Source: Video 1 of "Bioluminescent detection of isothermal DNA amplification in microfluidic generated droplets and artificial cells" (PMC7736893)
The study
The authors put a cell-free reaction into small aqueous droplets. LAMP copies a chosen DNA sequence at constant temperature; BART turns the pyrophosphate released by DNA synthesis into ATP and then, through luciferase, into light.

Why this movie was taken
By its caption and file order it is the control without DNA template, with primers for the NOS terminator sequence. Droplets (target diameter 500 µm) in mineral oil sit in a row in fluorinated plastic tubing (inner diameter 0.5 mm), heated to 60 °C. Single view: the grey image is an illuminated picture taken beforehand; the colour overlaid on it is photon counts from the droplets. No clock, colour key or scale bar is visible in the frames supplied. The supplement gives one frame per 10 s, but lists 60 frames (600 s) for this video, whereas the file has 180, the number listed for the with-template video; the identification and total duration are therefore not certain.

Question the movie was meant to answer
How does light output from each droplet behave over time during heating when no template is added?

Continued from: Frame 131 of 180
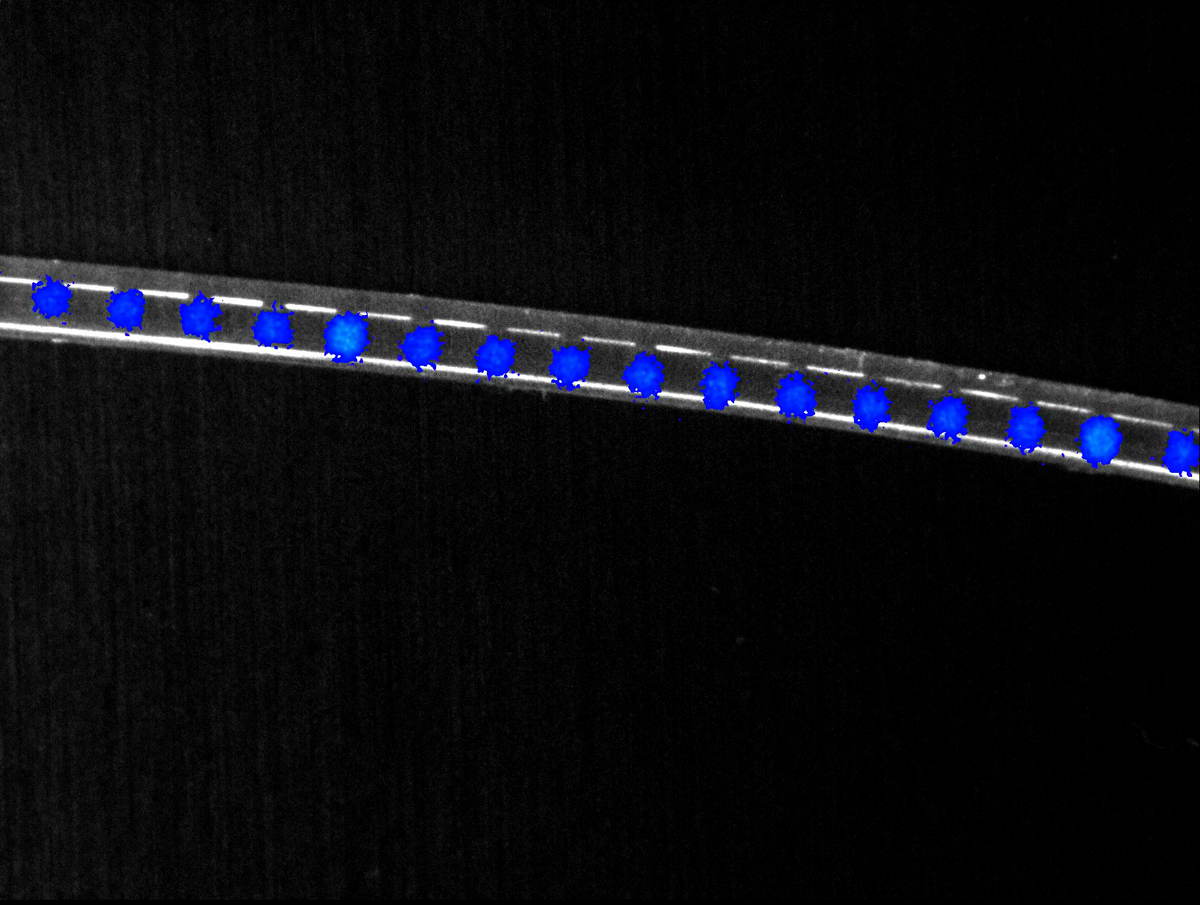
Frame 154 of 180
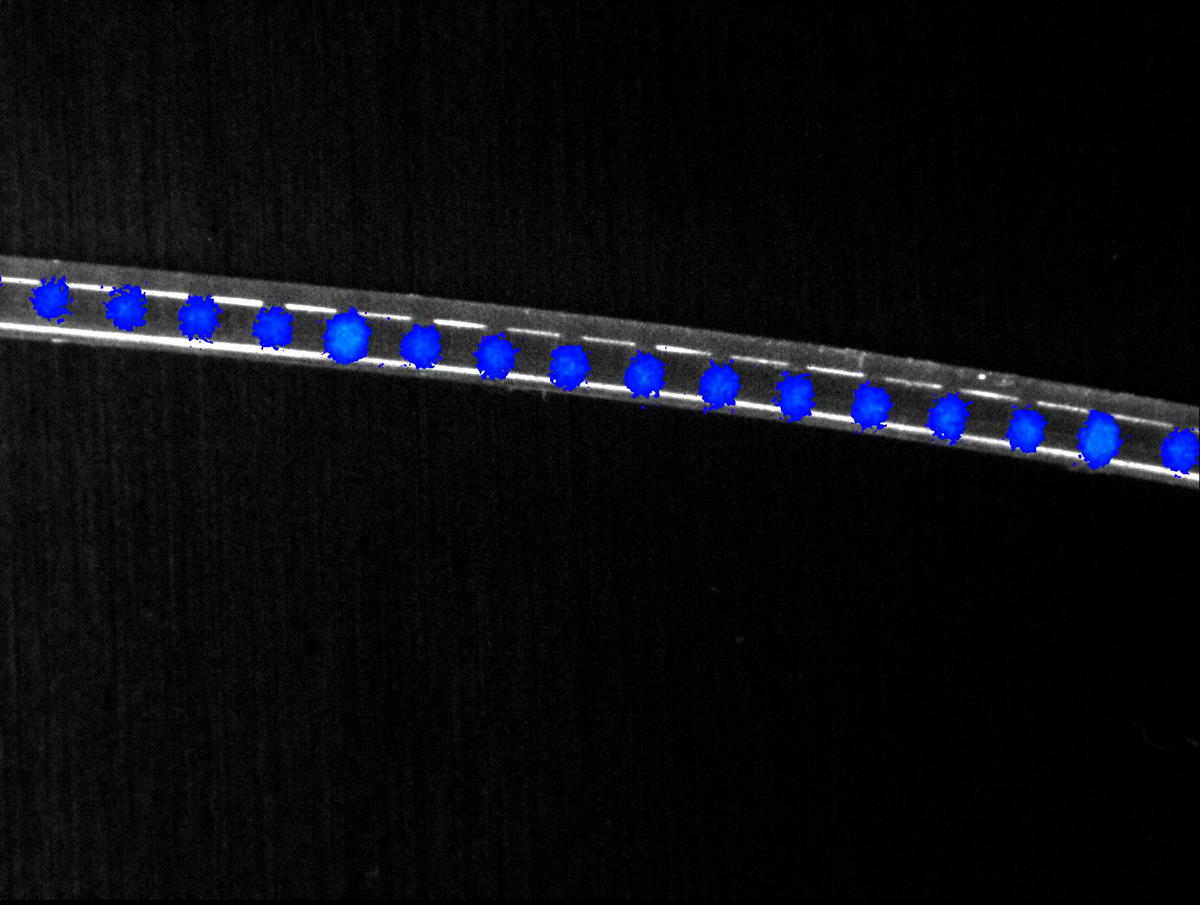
The fifth and next-to-last droplets have reached a plateau over these 23 frame steps, nominally 230 s. Their central signal no longer rises, and that of the next-to-last slips slightly, while their patches still widen a little at the rim. The 14 others creep up slightly. No droplet shows a BART rise, or the loss of light that would follow one, by nominally 25.5 min.

The row now also works as a rough digital test. If template molecules were scattered at random and every copy had amplified by now, 16 droplets without a burst would make an average above about 0.2 copies per droplet unlikely. That would be only a few copies per microlitre, taking the droplets at their target diameter. The condition matters: single copies of another GM target took about 34 min on average to peak in LAMP-BART, though the NOS terminator assay was faster than those it was compared with (PMC6279926). The no-template reading is therefore firmer, but not proven.

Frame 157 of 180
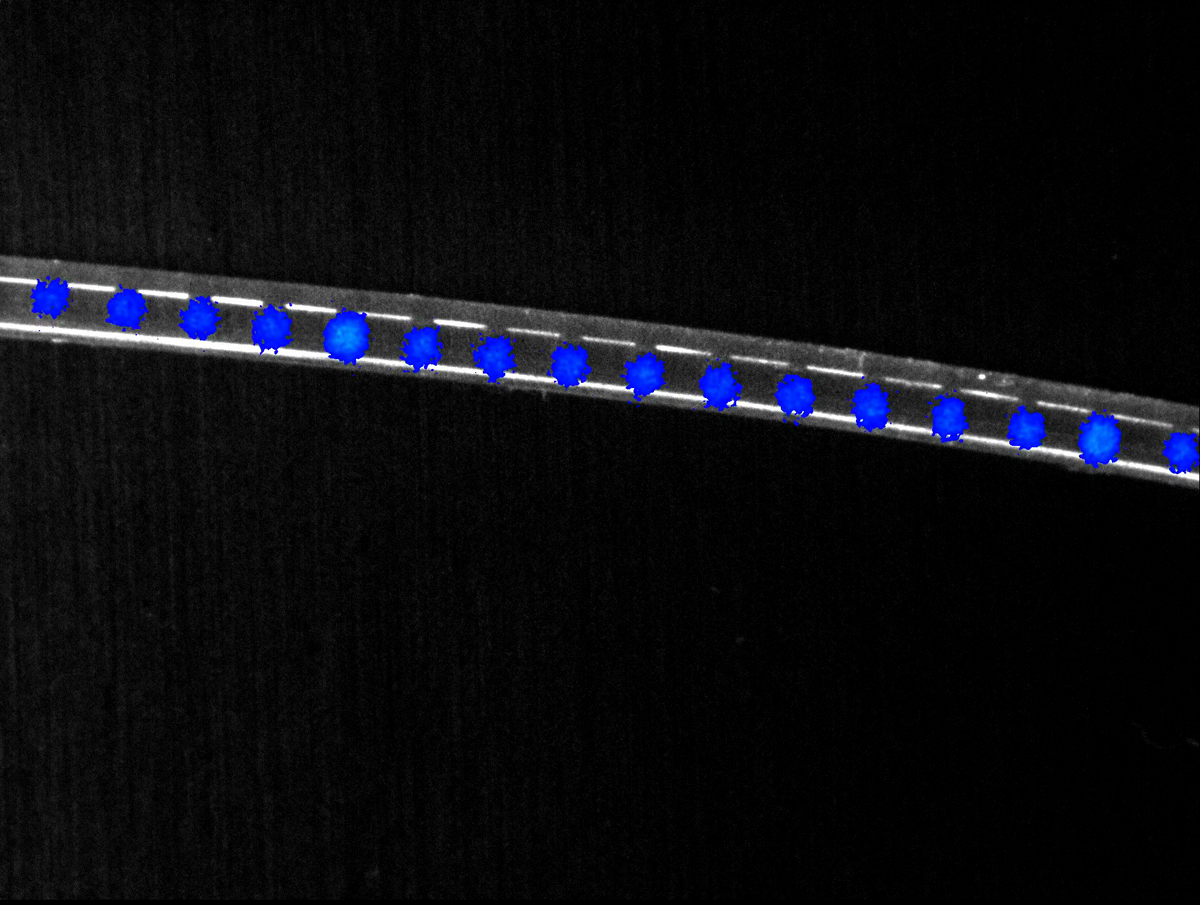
The 14 ordinary droplets dim slightly together over these three frame steps, nominally 30 s, while the fifth and next-to-last hold their plateau. A loss shared by separate reactions at the same moment is unlikely to come from DNA synthesis or ATP use inside them. It is also not a proportional loss of luciferase activity or camera sensitivity, which should have lowered the two brightest most. A small change in the camera background, to which dim droplets are most sensitive, is more probable.

By nominally 26.0 min no droplet has started a steep flare or gone dark, and 30 s adds little to the no-template reading.

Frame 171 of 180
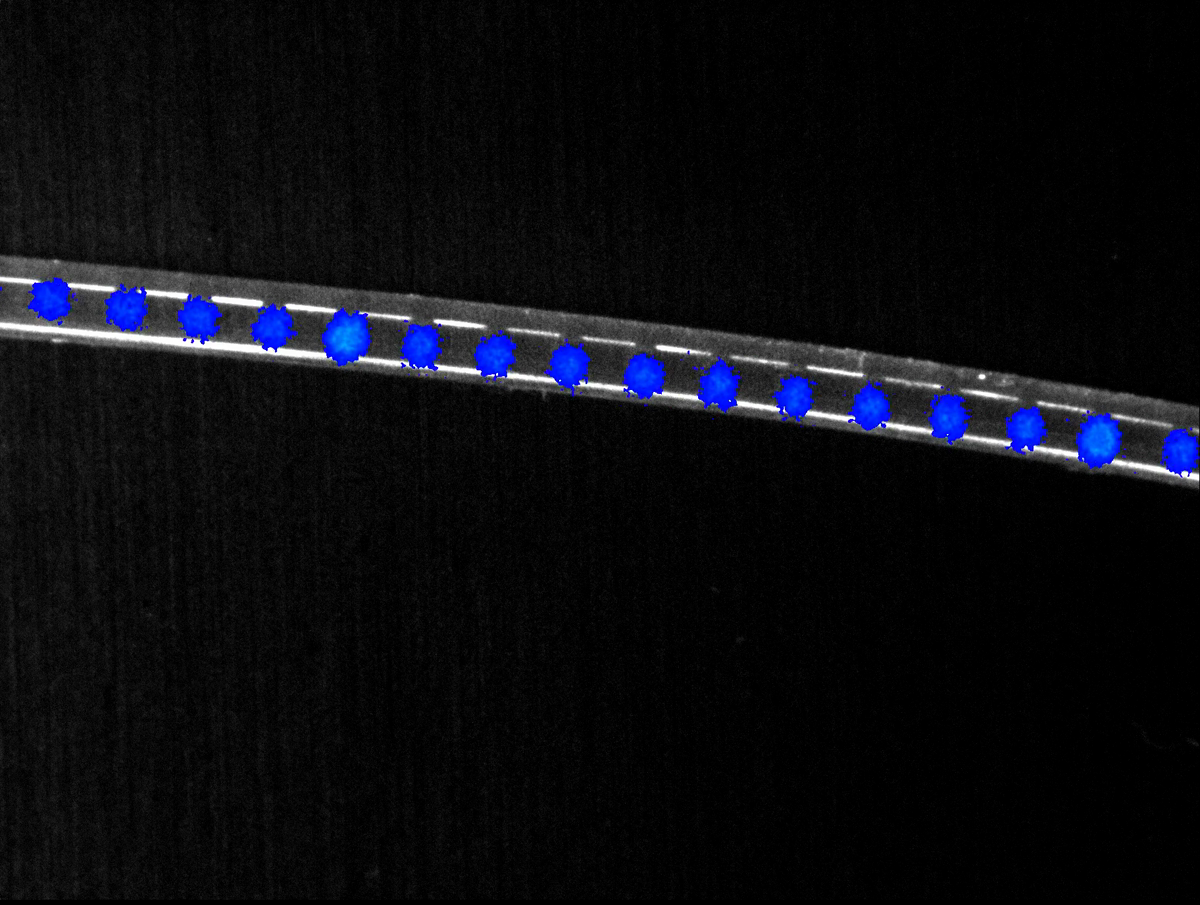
The 14 ordinary droplets stay slightly dim for most of these 14 frame steps, nominally 140 s, then recover together to their earlier glow. The fifth and next-to-last hold their plateau throughout, with neither the acceleration expected from amplification nor the collapse that follows a burst. Because the dip reverses fully and skips the two brightest reactions, it is more likely an imaging shift than luciferase failing. A few counts at the upstream edge, which come and go, fit a further glowing droplet just outside the view.

The emission patches also keep their positions and spacing, so the droplets have not visibly moved or merged during heating; the grey image, taken beforehand, could not show this. By nominally 28.3 min no droplet has given a BART burst. This strengthens the no-template reading modestly. Failed polymerase would look the same in this row alone, but the companion with-template row shows that the study's LAMP-BART mix can burst in such tubing.

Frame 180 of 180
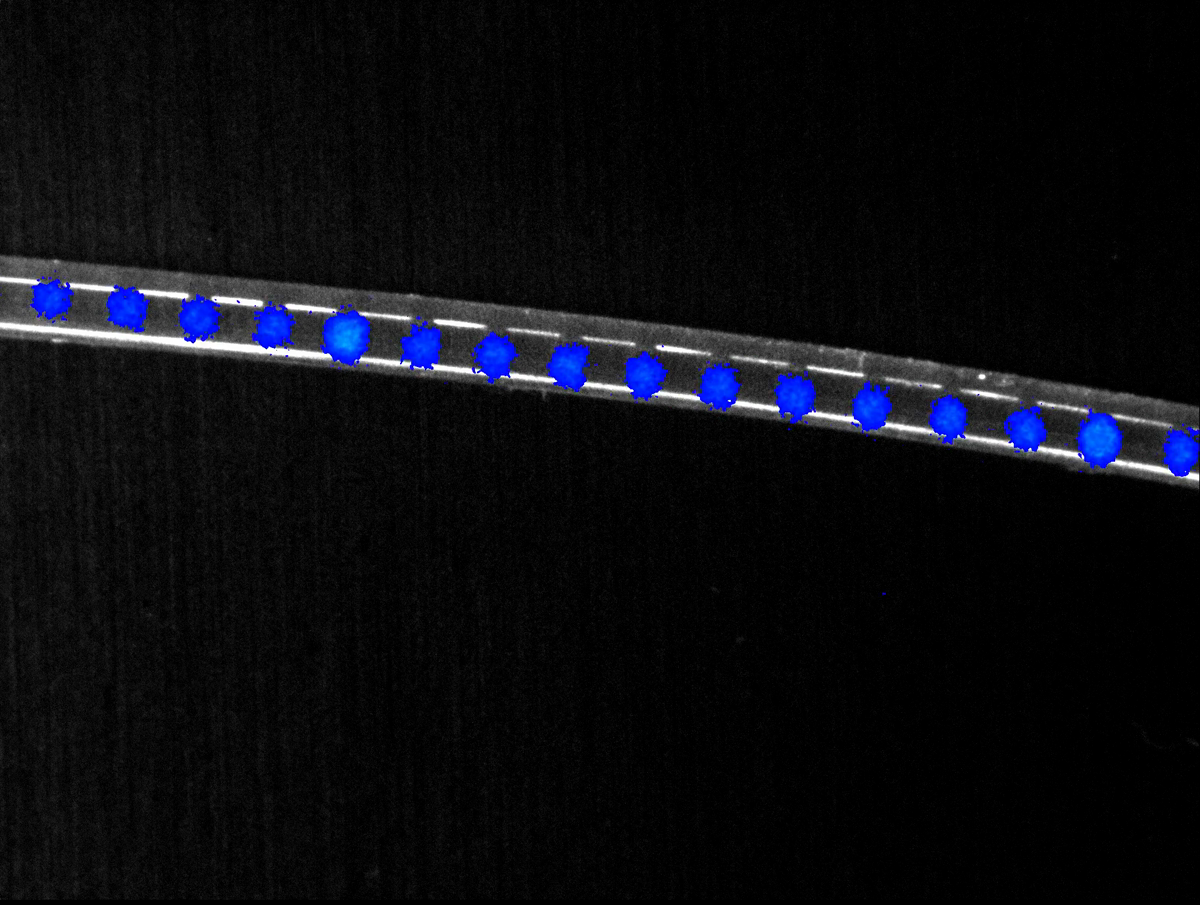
Luciferase ends the recording still at a low glow in 14 droplets, with the fifth and next-to-last on a plateau well above it. Over these nine frame steps, nominally 90 s, there is no further clear change. The two bright patches now cover about 1.5 and 1.4 times the area of the average of the rest.

Across nominally 29.8 min, the row fell briefly in the first 20 s, 14 droplets then crept up only slightly, and two climbed gradually before levelling off. None burst or went dark. In the companion with-template row every droplet burst within minutes and then faded, so the absence of a burst here is what droplets without template should show. The background ATP or dATP supply has lasted throughout. The two bright droplets may report slow nonspecific synthesis, since that gives a slow rise without a sharp switch-off in BART (PMC2994769), or a drift in their ATP balance or luciferase. The light alone cannot decide, and it cannot exclude amplification starting later.

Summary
Each oil-isolated droplet is a separate LAMP-BART reaction: polymerase releases pyrophosphate, ATP sulfurylase converts it to ATP, and luciferase spends ATP as light. Light therefore reports ATP supply and luciferase activity together.

Luciferase worked in all 16 visible droplets from frame 1 to frame 180 (nominally 29.8 min), with no BART burst or collapse. In the first 20 s the row dimmed, mainly in its brighter downstream half. Fourteen droplets then held a low glow that crept up slightly. Two, the fifth and next-to-last, climbed steadily from about frame 6, slowed after about frame 80 and reached a plateau by about frames 110 to 130. Their patches ended about 1.5 and 1.4 times the area of the average of the others, having begun their climb at nearly the same size. Their neighbours did not follow.

The background glow is probably mostly luciferase using dATP, as in tube LAMP-BART, with recycling of pyrophosphate as a possible aid (PMC2994769).

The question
Without template, 14 droplets kept a low, nearly steady glow, two brightened gradually, and none burst. The companion row (Supplementary Video 2) shows what template does: all its droplets rose together, peaked near frame 14 (about 2 min), and were almost dark by frame 40. That recording has 60 frames and this one 180, so the lengths listed for the two were probably exchanged, and this row is very probably the control.

The movie therefore answers the question well in kind. It does not give rates, because the colour scale is uncalibrated, and the start of heating relative to frame 1 is not shown. Amplification beginning after the recording remains possible.

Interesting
1. Two separated droplets brightened progressively from about the same level as nearby droplets. More reaction mix alone does not explain a lead that develops during heating. The gain slowed with time, unlike exponential target amplification; slow nonspecific synthesis fits, since in BART it gives a slow rise without a sharp switch-off (PMC2994769). Better-preserved luciferase or slower loss of ATP would also fit. I am confident of the rise, but not of its cause. Recovering and sequencing DNA from such droplets, beside rows lacking polymerase or primers, would test it.

2. The glow of the other droplets did not decay, whereas tube reactions without template dimmed gradually (PMC2994769). A heat-stable luciferase with plentiful dATP, or a slow gain in ATP offsetting enzyme loss, could explain this. I am confident of the persistence and only moderately of the source. Omitting dATP, ATP sulfurylase or adenosine phosphosulfate one at a time would separate them.

3. The downstream half lost much of its excess within 20 s, although the first few droplets stayed dimmest throughout. Early use of trace ATP or pyrophosphate, or uneven warming, could cause the fall. I am confident of the fall but not of its cause. Recording temperature along the tubing, and repeating with the row reversed, would test this.

